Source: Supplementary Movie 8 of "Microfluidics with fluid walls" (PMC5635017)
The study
The authors print small volumes of aqueous liquid on to unpatterned plastic or glass dishes, so that the liquid is held by interfacial forces rather than by solid walls, and cover it with an immiscible fluorocarbon liquid, FC40, to prevent evaporation. They test such drops and circuits with human cells and with bacteria.

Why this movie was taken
It is part of the biocompatibility tests. Human embryonic kidney (HEK) cells were plated in a 4 µl drop (150 cells/µl) of DMEM plus serum on a standard tissue-culture dish, overlaid with FC40 and grown for 24 h before filming began. The dish was kept on the microscope in 5% CO2. Single-panel, greyscale phase-contrast view; no fluorescent marker is shown and no drug treatment is described for this movie. Images were taken every 10 min for 48 h (289 frames). No clock or scale bar is visible in the frames supplied.

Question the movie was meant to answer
How do human cells behave over two days when kept in a small drop of medium under FC40?

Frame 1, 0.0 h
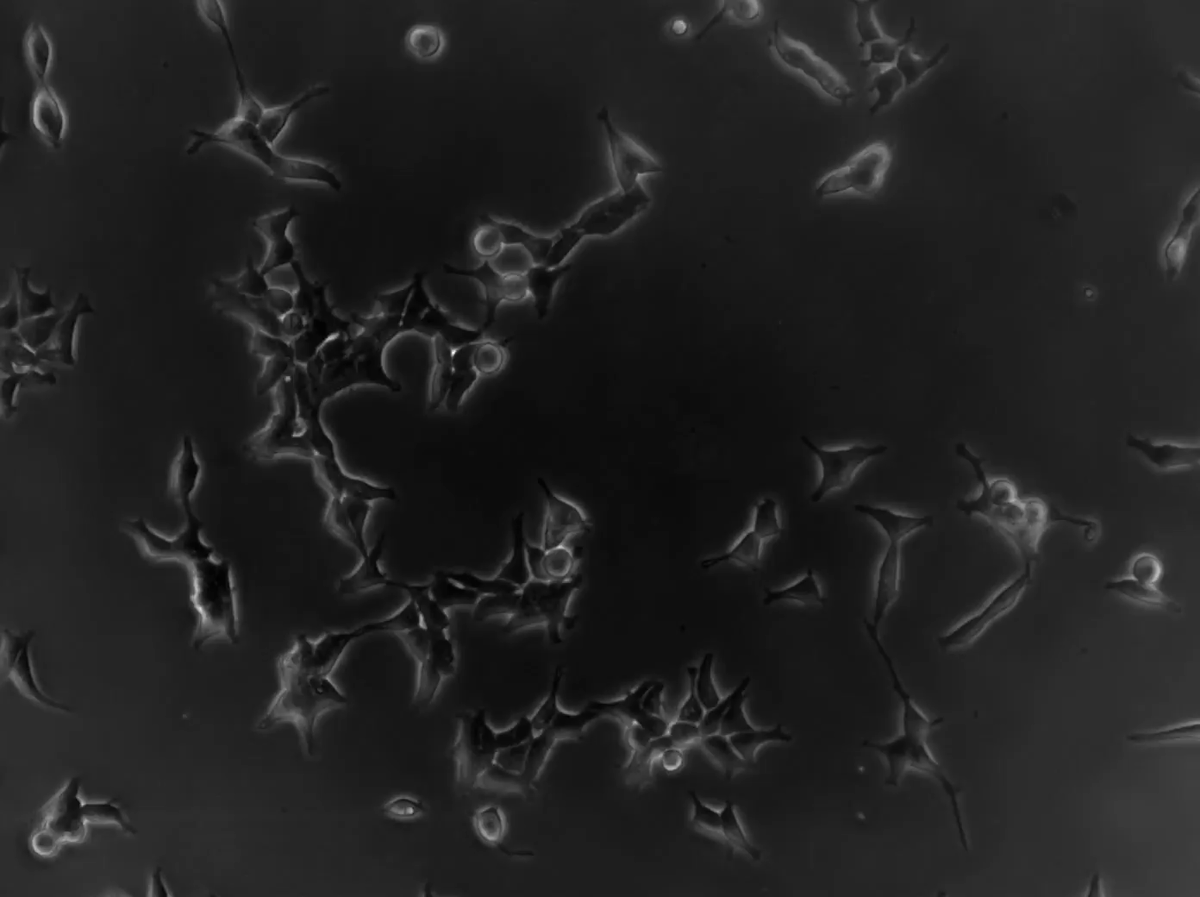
These human embryonic kidney cells are living as an adherent culture in a finite pool of medium. About 600 were seeded in 4 µl, with FC40 replacing a solid lid. HEK cells normally grip serum proteins adsorbed to the plastic through integrins, spread by actin-driven protrusion, hold neighbours through cadherin junctions (293 lines express N-cadherin, PMC5936767), and round up to divide every one to two days (43 h doubling for serum-grown adherent cells in one study, PMC9485887). FC40 blocks evaporation, which would otherwise concentrate the salts, yet it dissolves oxygen and CO2 well, so respiration and bicarbonate buffering should continue. Glucose and amino acids, however, come only from the drop. The movie therefore tests whether cells keep attaching, moving and dividing for two days.

After 24 h in the drop, the population looks attached and mostly healthy. Most cells are flat, angular or spindle-shaped, with tapered processes that indicate firm adhesion. Many are joined into branching chains and islands, probably through both division and cell-cell adhesion, while others remain solitary, and much of the plastic is still bare. The concave free edges of the chains suggest that cells are pulling on one another between anchored points. A minority are round and phase-bright; these could be mitotic, poorly attached or dying, and only their later fate will distinguish these possibilities.

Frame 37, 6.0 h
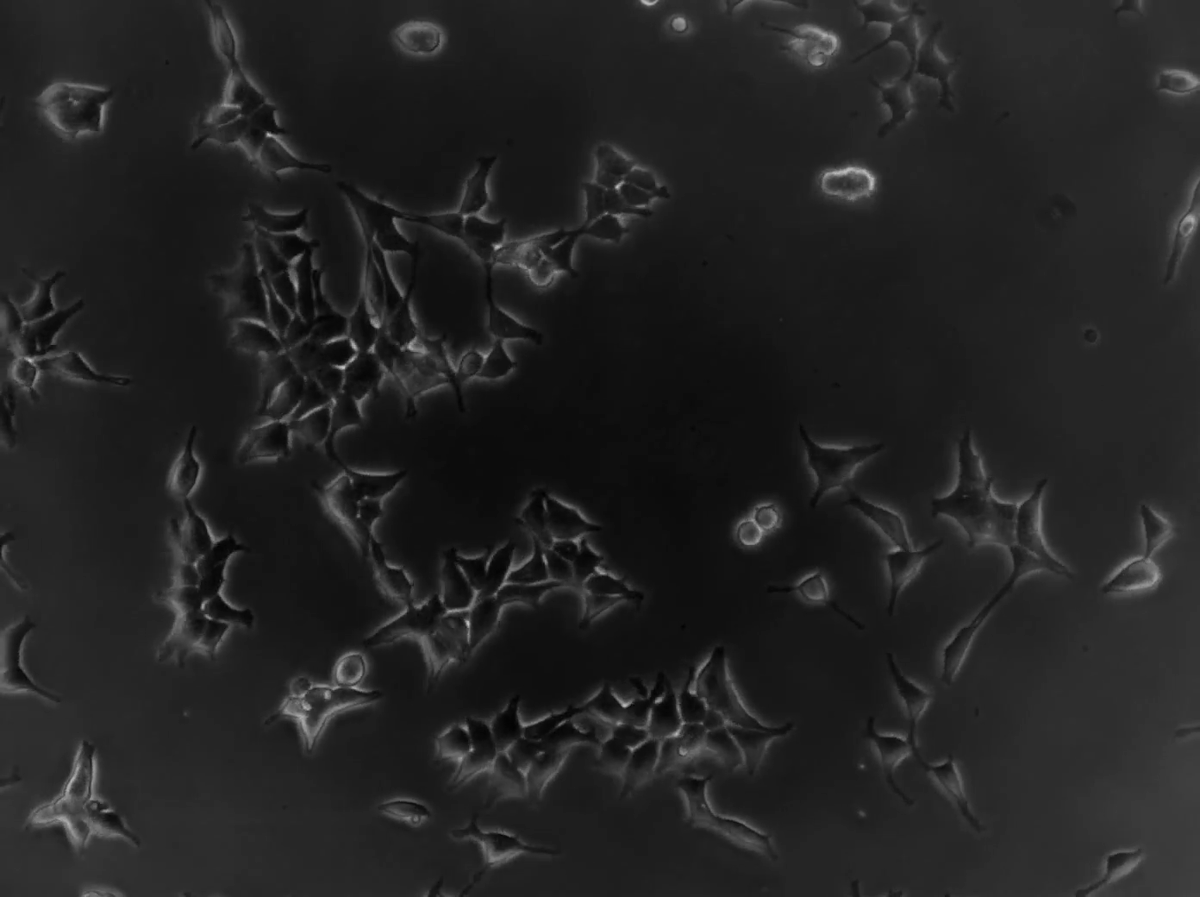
The cells are remodelling a living network, breaking and remaking contacts within hours while the islands fill in. The chain joining the upper and lower islands parts at about 1.8 h, just as cells at its free end round up. A round body there at 1.5 to 1.7 h becomes two small bodies by 2.3 h and spreads again by 3 h, so mitotic rounding probably released the link, as cells dismantle focal adhesions on entering mitosis (PMC9106588). A process from the lower island then reaches up and restores contact by about 4 h. Within the islands, cells become more polygonal and closely packed, suggesting stronger cell-cell adhesion and more cells.

The round cells now separate by fate. One on the lower island's edge cleaves at 1.3 to 1.5 h and flattens by 2 h; others round at the start flatten on a similar course. Right of the lower island, two flat neighbours round one after the other, at about 3.8 h and 4.5 to 5 h, so the bright doublet at 6 h is a pair of rounded cells, not two daughters. An isolated cell at upper right stays compact and bright from 1 to 6 h, too long for typical mitosis, so it is probably poorly attached or stressed.

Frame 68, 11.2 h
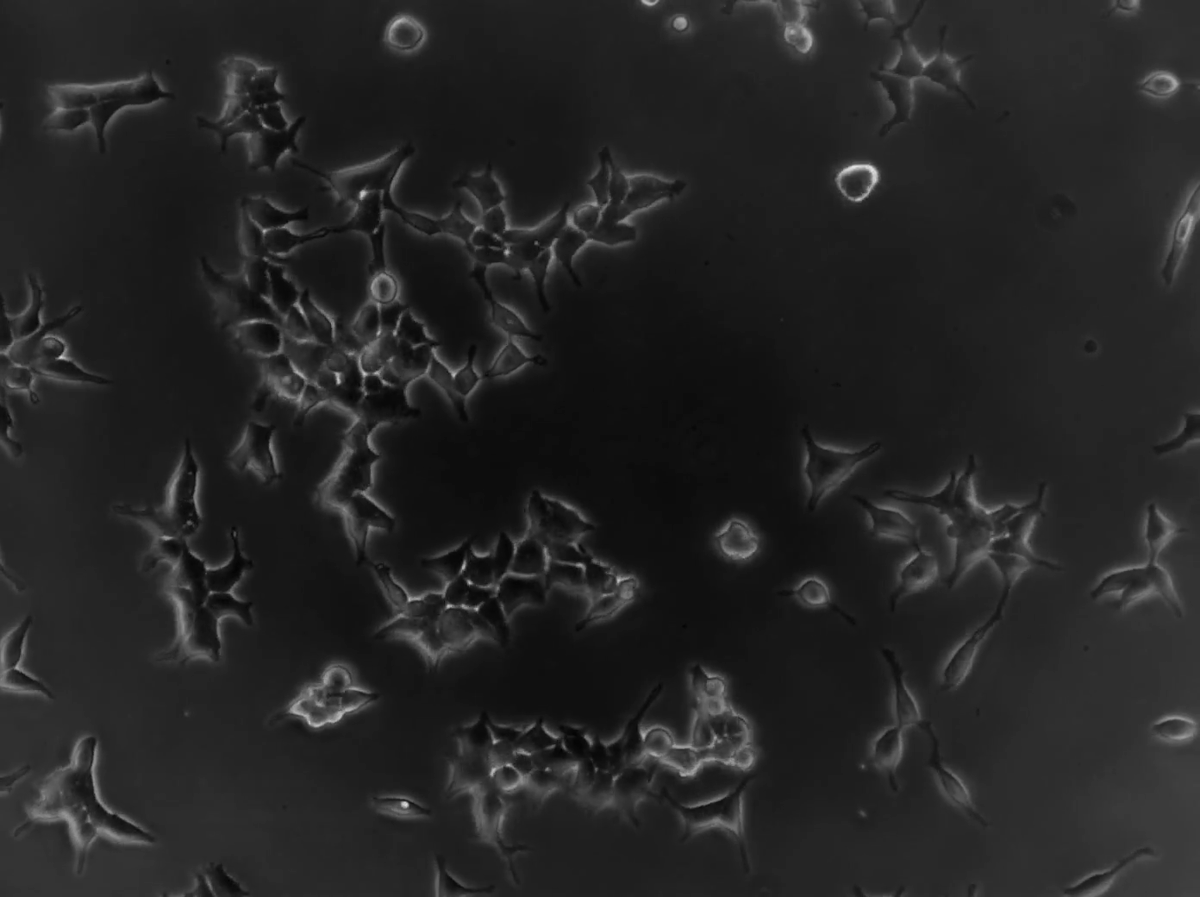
The population is dividing briskly, and cytokinesis is now plain. In the lowest island, several cells flat at 6.8 h are round by 7.3 to 7.7 h; one in the island's narrow waist pinches into two small bodies at 7.8 h, and the group is flat again by about 8.5 h. A cell in the connecting chain follows the same course. Such brief rounding, with loosened adhesions and a stiffened cortex, fits mitosis. At the right end of the lowest island another cell rounds by 7.7 h and is two bodies by 8.3 h; at least one stays round for over two hours while the cells around it heap up, so division there is combined with slow re-spreading. A further cell rounds beside it from about 10.5 h.

The two rounded neighbours right of the middle island also divide: one cleaves at 6.7 h and the other at 7.5 to 7.8 h, giving four bodies. Instead of spreading, these gather into one compact, bright cluster by 9.5 h, still unspread at 11.2 h, suggesting that cohesion outruns adhesion to plastic.

The middle island, after a burst of rounding at about 8.2 to 8.8 h, closes its gaps into a compact polygonal sheet. Contacts remain reversible: one cell leaves the large upper island by about 10 h.

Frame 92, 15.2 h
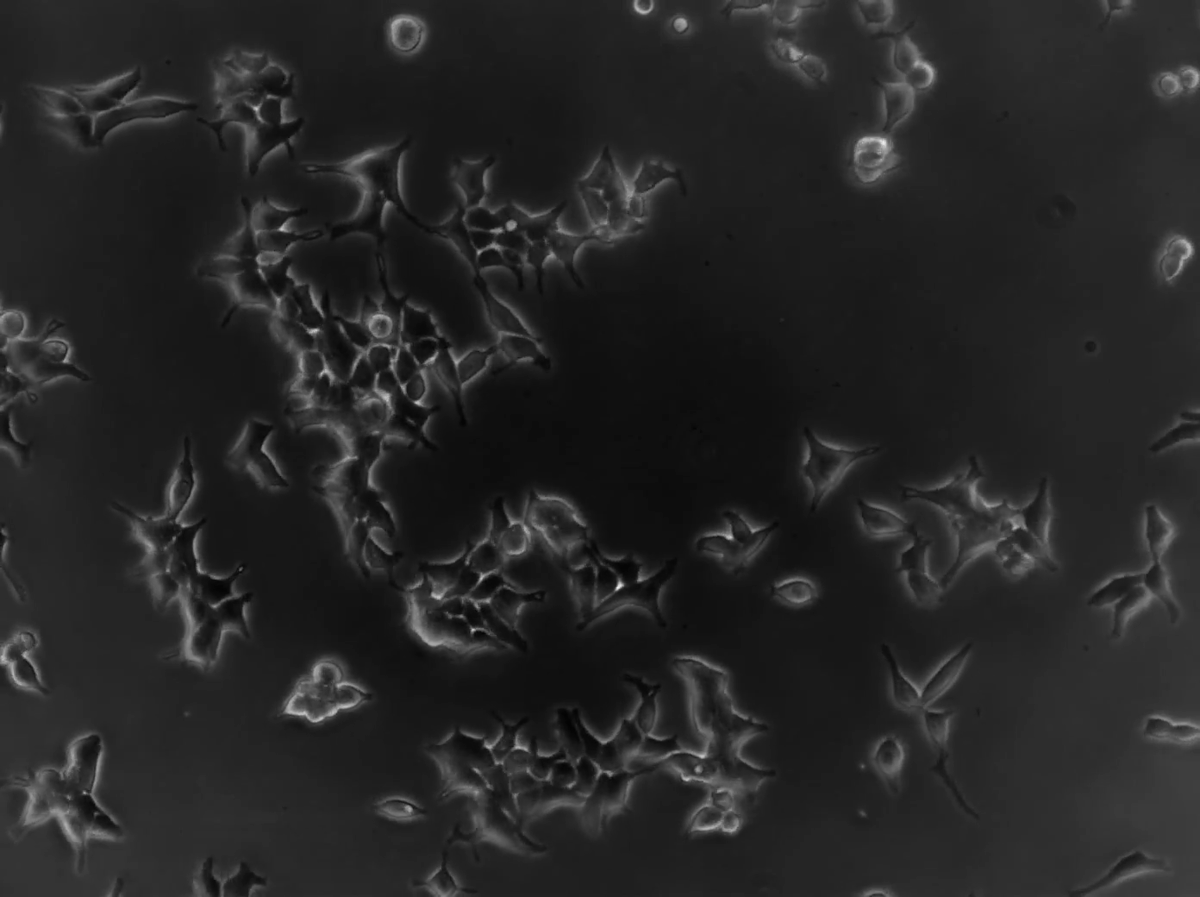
The population is still proliferating, and most of its rounding is reversible. A solitary cell near the right edge rounds at about 12 h, cleaves at 12.7 h and is an attached pair by 15.2 h. A cell beside the right-hand island keeps almost the same time, round at 12 h, two bodies at 12.7 h and two flat daughters by 14.5 h, so rounding to cleavage takes under an hour. At the right edge two more cells become rounded doublets by 15.2 h, probably in cytokinesis. In the lowest island, a round cell splits at about 11.5 h and the heaped right end is flat by 12.2 h. Paired cells in the large upper island's left flank round at 12.5 h and are flat by about 13.8 h.

The compact cluster right of the middle island spreads into a group of several cells by about 13.8 h, so its long rounding was delayed attachment rather than death. One round cell atop the large upper island, however, has persisted for five hours, too long for ordinary mitosis.

The large upper island tightens into a cobblestone sheet, whereas the middle island opens a cleft by 13.8 h and pulls into two lobes, probably because contraction exceeded its weaker junctions. A spindle cell likewise lets go of the right-hand island by 14 h and meets the cells below.

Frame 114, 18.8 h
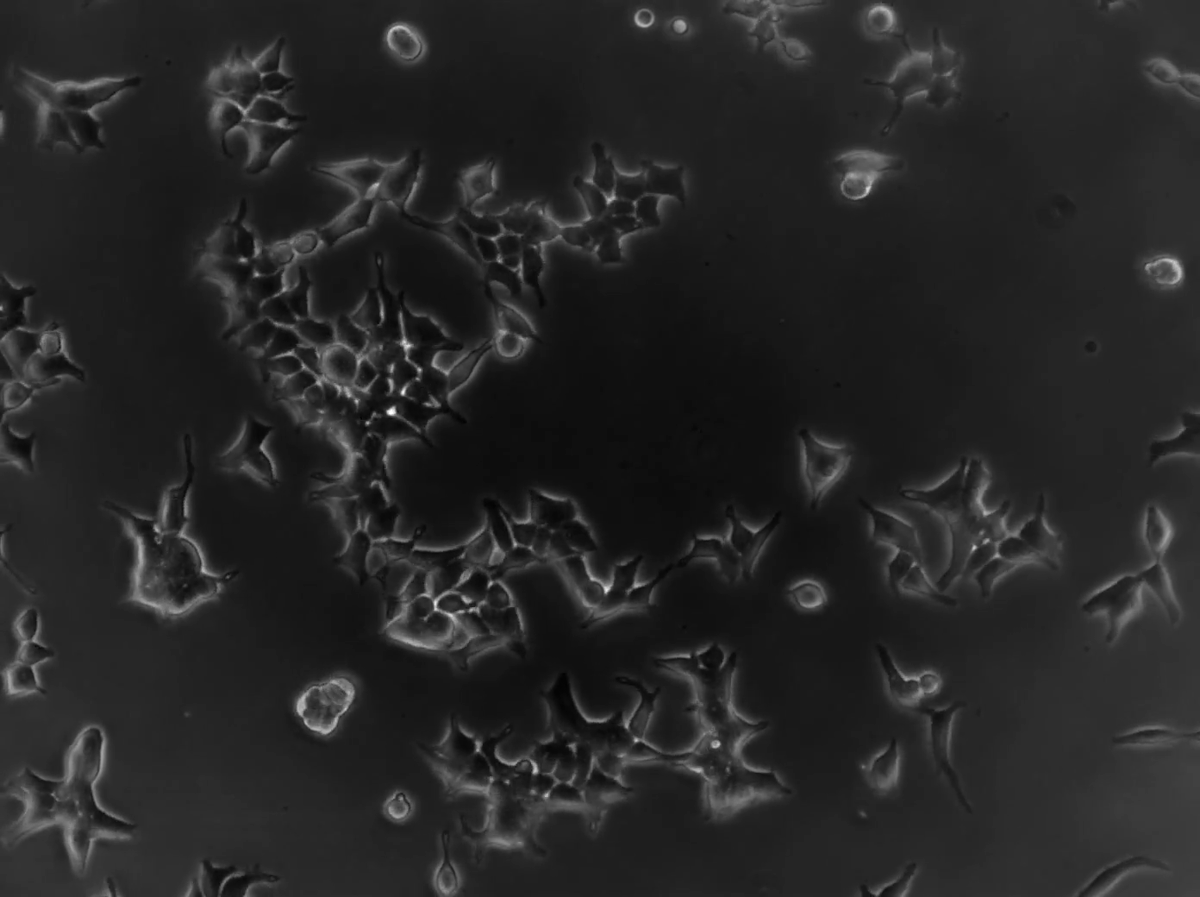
The cells are still dividing, and tension between neighbours is now reorganising whole groups. At the right edge of the middle island, one cell goes from flat at 17.0 h to round at 17.7 h, a doublet at 18.2 h and flattened neighbours by 18.8 h, a division of roughly an hour or two. A cell at the top left of the large upper island is round at 17.8 to 18.2 h and a doublet by 18.5 h, a similarly quick cleavage.

Some groups gather up. In the elongated island at far left, several cells at the lower end round together from about 16.3 h, and the end draws into a smooth-edged mound by 17 to 18.8 h. The small cluster below it shows rounded lobes by 16.3 h and is balled up by 18.5 h. Cell-cell adhesion and cortical tension may exceed grip on the plastic here, but overlapping mitotic rounding could contribute. At upper left, a thin tether between two groups forms by 15.8 h and is lost by 18.5 h. Meanwhile the middle island's extensions rejoin the large upper island.

The long-lived round cell there shrinks, turns granular at 16.7 to 17.0 h and is gone by 17.2 h, with bright specks nearby, suggesting death, though re-spreading under or over its neighbours remains possible.

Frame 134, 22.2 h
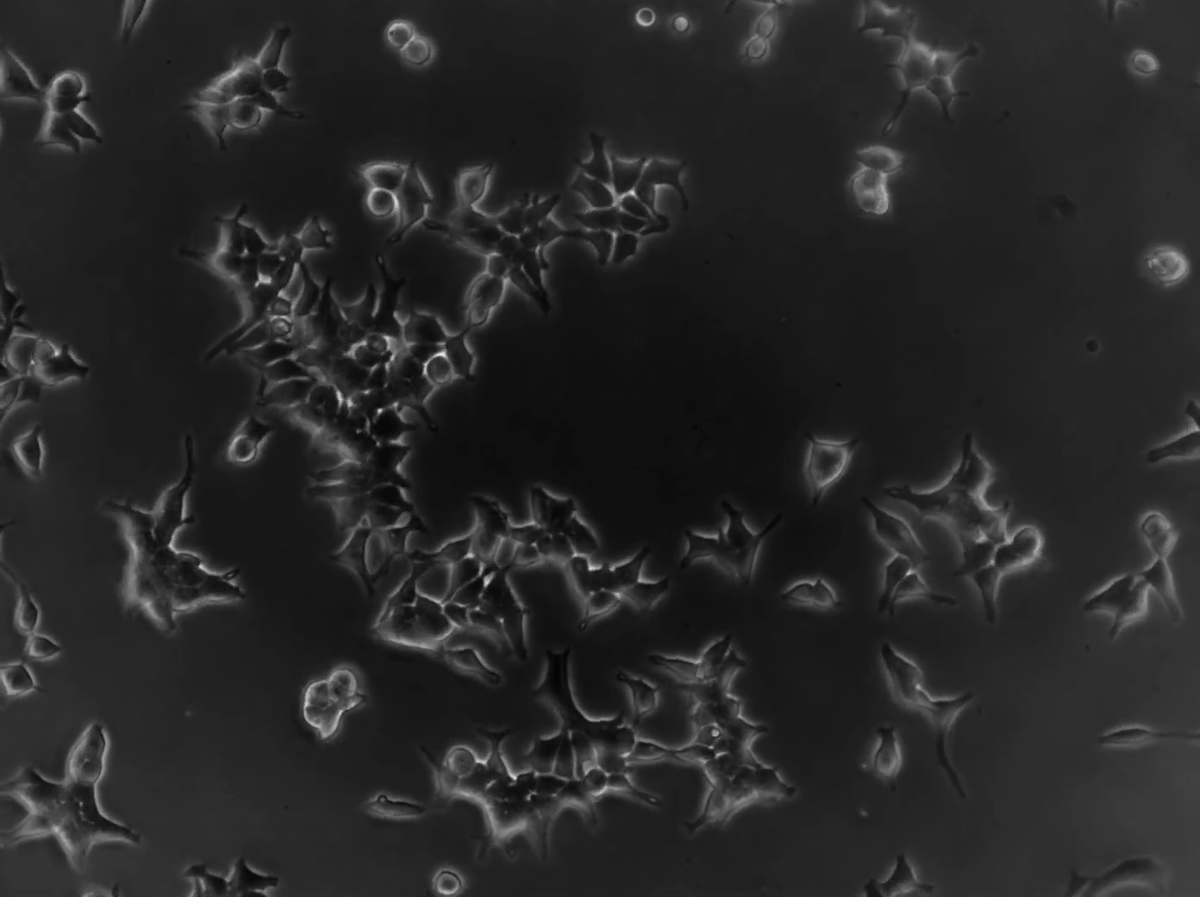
The cells are still dividing, and some daughters rebuild contacts while others are lost. A round cell between the large upper island's right flank and the right limb of the arch cleaves at 19.2 to 19.5 h; the cell above it rounds and itself divides at about 20.5 h. By 22.2 h the progeny have spread into a spindle-shaped bridge between flank and arch, so division itself can help rebuild links. On that island's left flank two cells divide in turn: one round at 20.3 to 20.7 h is two bodies at 20.8 h, and a neighbour round from 21.5 h is two bodies at 22.2 h.

The arch above that island, continuous at 20.2 h, has parted by 20.5 h and its upper cells have drawn into a compact group; so quick a recoil implies that the link was under tension, probably from actomyosin. The middle island's right arm also loses its thin link to a small group on its right at about 19.5 h.

The smooth mound at far left has re-spread with pointed edges, so its contraction was temporary, but the small cluster below it remains balled up. At the top, an isolated cell pinches at 19.2 h and is a doublet by 19.8 h that stays round for two hours, suggesting division with poor re-attachment.

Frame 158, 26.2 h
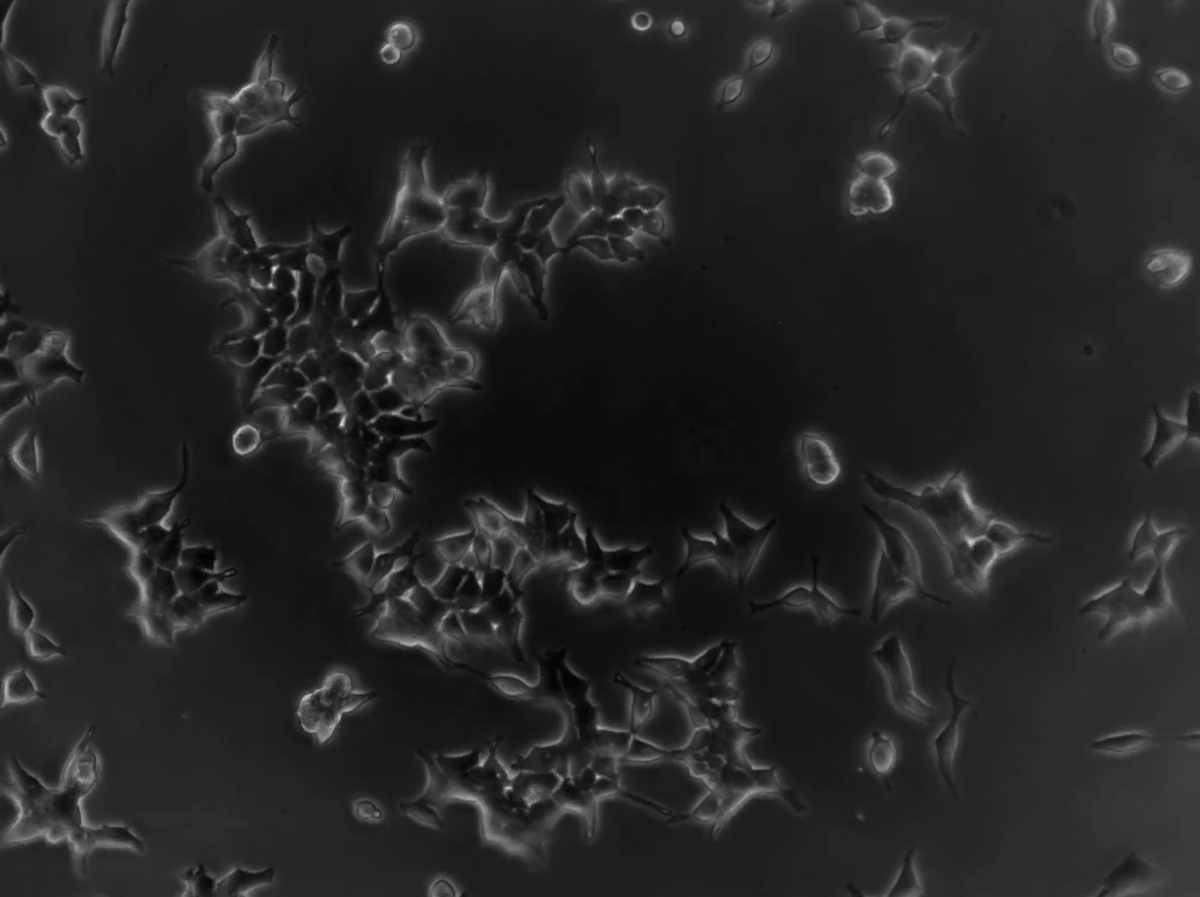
The population is still dividing, and re-spreading daughters are rebuilding the broken arch above the large upper island. On its left, a round cell forms a doublet by 22.8 h, then spreads into a tapered shape by about 24.8 h. A neighbour rounds, becomes a doublet by 25.2 to 25.5 h and flattens by 26.2 h, leaving the arch continuous. A solitary cell left of the right-hand island gives the clearest division: angular at 23.5 h, round from 23.8 to 25.0 h, cleaving at 25.3 h and paired at 25.5 h. A cell just left of the large upper island is less orderly: round by 22.5 h, it pinches into two lobes at 23.2 h, yet looks like one oval body by 24.2 h, so cleavage may have failed or the daughters overlap.

Elsewhere tension wins. The neck joining the large upper and middle islands parts by about 25 h and its upper end draws back, probably under actomyosin pull. On that island's right flank, cells divide at about 23.0 and probably 25.2 h and then heap into a lobed, phase-bright mound, suggesting that crowding by daughters locally outruns spreading. Meanwhile, a spindle-shaped cell reaches from the middle island toward the lowest one.

The isolated top doublet is still round after six hours with unequal lobes, so stress or death now seems more likely than delayed re-attachment.

